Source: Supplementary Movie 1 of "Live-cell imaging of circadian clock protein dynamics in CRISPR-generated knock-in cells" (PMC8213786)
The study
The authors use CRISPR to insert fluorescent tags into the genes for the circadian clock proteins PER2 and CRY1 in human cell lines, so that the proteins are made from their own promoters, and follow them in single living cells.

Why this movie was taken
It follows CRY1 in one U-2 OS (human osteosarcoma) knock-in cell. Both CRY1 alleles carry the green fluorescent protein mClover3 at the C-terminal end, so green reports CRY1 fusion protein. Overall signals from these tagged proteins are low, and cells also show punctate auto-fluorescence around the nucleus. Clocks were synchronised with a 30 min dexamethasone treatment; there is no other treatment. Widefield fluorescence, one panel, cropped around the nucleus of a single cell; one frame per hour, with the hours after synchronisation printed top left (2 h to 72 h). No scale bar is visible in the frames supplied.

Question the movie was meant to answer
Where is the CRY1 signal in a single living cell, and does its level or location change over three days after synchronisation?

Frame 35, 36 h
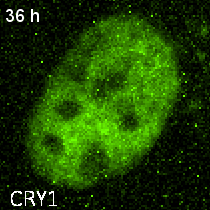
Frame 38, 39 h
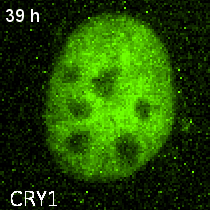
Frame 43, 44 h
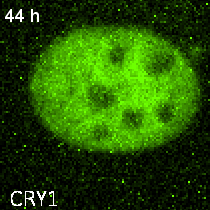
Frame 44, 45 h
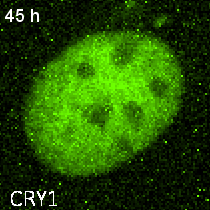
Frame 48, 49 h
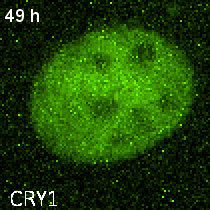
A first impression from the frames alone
The daughter nucleus swings back and forth within a limited arc instead of rotating freely. Seen: judged by eye from the line joining two nucleoli, the nucleus turns one way by roughly 180 degrees from about 36 to 48 h. It then returns by about 52-53 h, swings part-way out by 56 h, back by 58 h and out again by 72 h. Views at about 40, 52 and 60 h have nearly the same orientation and nucleolar layout, and reversals at one end occur at a similar angle. In other cells, motors and LINC complexes rotate nuclei. Inference: repeated returns suggest an elastic restraint or a fixed cell axis that stores the turn and pulls the nucleus back. Hourly sampling could hide faster turns or full revolutions, and the whole cell might be turning. The notes record the turns but not that they are bounded.

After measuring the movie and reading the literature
One daughter nucleus swings back and forth, unbounded
In one human cell, the nucleus turned by nearly 200 degrees after division and then came back, but its swings were no more limited than those expected from turning at random.

The evidence that would decide the cause is missing: the movie has no cell outline, centrosome or motor perturbation, and hourly frames could hide fast turns. What follows concerns one daughter nucleus and the comparable stretches in two other movies.

After division at about 27 h the nucleus visibly turns one way and then back. Tracking the whole nucleolar pattern, which recovered known rotations to within 2 degrees in 30 of 30 trials, gives +188 degrees from 37 to 46 h, back by 53 h, out 80 degrees by 56 h, back 98 by 58 h, then about 130 out by 72 h. The views at 40, 52 and 60 h nearly coincide. The reader's description of the turns is right, except that the peak is at 46 h.

The claim of a limited arc does not hold. The nucleus spans 201 degrees; a random walk with the same steps typically spans 229 (P = 0.35). Tests for a pull back are not significant (p = 0.56, 0.15). The fit does have the restoring sign, and angular spread falls at lags of 12-15 h, so a weak spring remains possible; I did not measure the power of the tests. Across all three trackable movies, 0 of 8 stretches were narrower than chance. Movie 5 shows about 205 degrees mostly one way, then after another division 277 degrees, including one 103-degree hourly step, with a return of about 190. Movie 2 nuclei stay within 90 degrees. Movies 3 and 4 are too dim.

Is the nucleus turning inside its cell? Outline and nucleoli turn together, so the nucleus is rigid, but this does not settle whether the cell turns too. The perinuclear glow is mixed evidence. It fits no turning better than full turning with the nucleus, and in 8 of 11 large steps it moved by less than half the nuclear turn. Yet the best fit is about a third of the turn, 3 of 11 steps followed by more than half, and a simpler puncta test slightly favoured co-rotation. A neighbour or background gradient could mimic a static ring. I favour rotation inside the cell at about 60%.

The source paper shows changing orientations in Figs 2a and 3b but neither mentions nor measures rotation; its supplementary figure pages were not viewed. I opened no independent rotation paper; nine searches found none, so placing this among known nuclear rotations rests on established knowledge recalled from memory. The turning is real and probably ordinary; an elastic restraint is unsupported.

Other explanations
1. Elastic restraint or fixed cell axis storing the turn (reader's idea), about 10%. For: three near-identical views; restoring sign of the fit; mean squared angle falls at lags 12-15 h. Against: none significant (p=0.56, 0.15); 0 of 8 stretches narrower than a random walk; the nuclear long axis takes all orientations (axis-only resultant 0.03, frames 28-71); Movie 5 spans 277 deg.
2. Whole cell turning or changing direction, about 28%. For: the outline turns too, the crop recentres the nucleus, the ring follows by about 0.3, 3 of 11 steps follow by more than half, puncta test 0.68 exceeds null. Against: full co-rotation fits worse than none, 8 of 11 steps. A neighbour or background gradient could fake the static ring, so this stays open.
3. Processing artefact (rotated crops, splices, tracking slips), about 1%. Against: self-consistent track, smooth intensities.
4. Full revolutions hidden between hourly frames: not excluded; smooth runs of small steps make it unlikely for most of the track.

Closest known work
The only paper opened is the source, PMC8213786: same cell, clock-protein levels, no rotation analysis. No independent rotation paper was opened. Nine searches returned none whose title or opening measures back-and-forth interphase nuclear rotation. Nearest seen only as search entries: PMC11310688 (Nesprin-2 with dynein and kinesin-1 in neuronal nuclear migration) and PMC8043254 (dorsal actin cables and nuclear positioning in fibroblasts); both concern position, not angle. That nuclei of cultured cells rotate, driven by motors, actomyosin and LINC complexes, is recalled from memory, an unverified lead. Left as new: only the measured angle track of this U-2 OS daughter and the related tracks in Movies 2 and 5.

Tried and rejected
A bounded arc: 0 of 8 stretches narrower than chance. Puncta centre-of-mass test: equivocal (static 0.80; co-rotation 0.68, just above null 0.66). First registration script crashed. Stretches around divisions in Movies 2 and 5 were left out because matching failed. A general rule that daughters turn more than mothers, hinted in my first draft, is withdrawn: rms steps are 8 then 27 deg per h here and 6 then 14 in Movie 2, but 17 then 18 across the first division of Movie 5. Not run: power of the random-walk tests, a positive control for the ring test, mean-reversion tests in Movies 2 and 5.

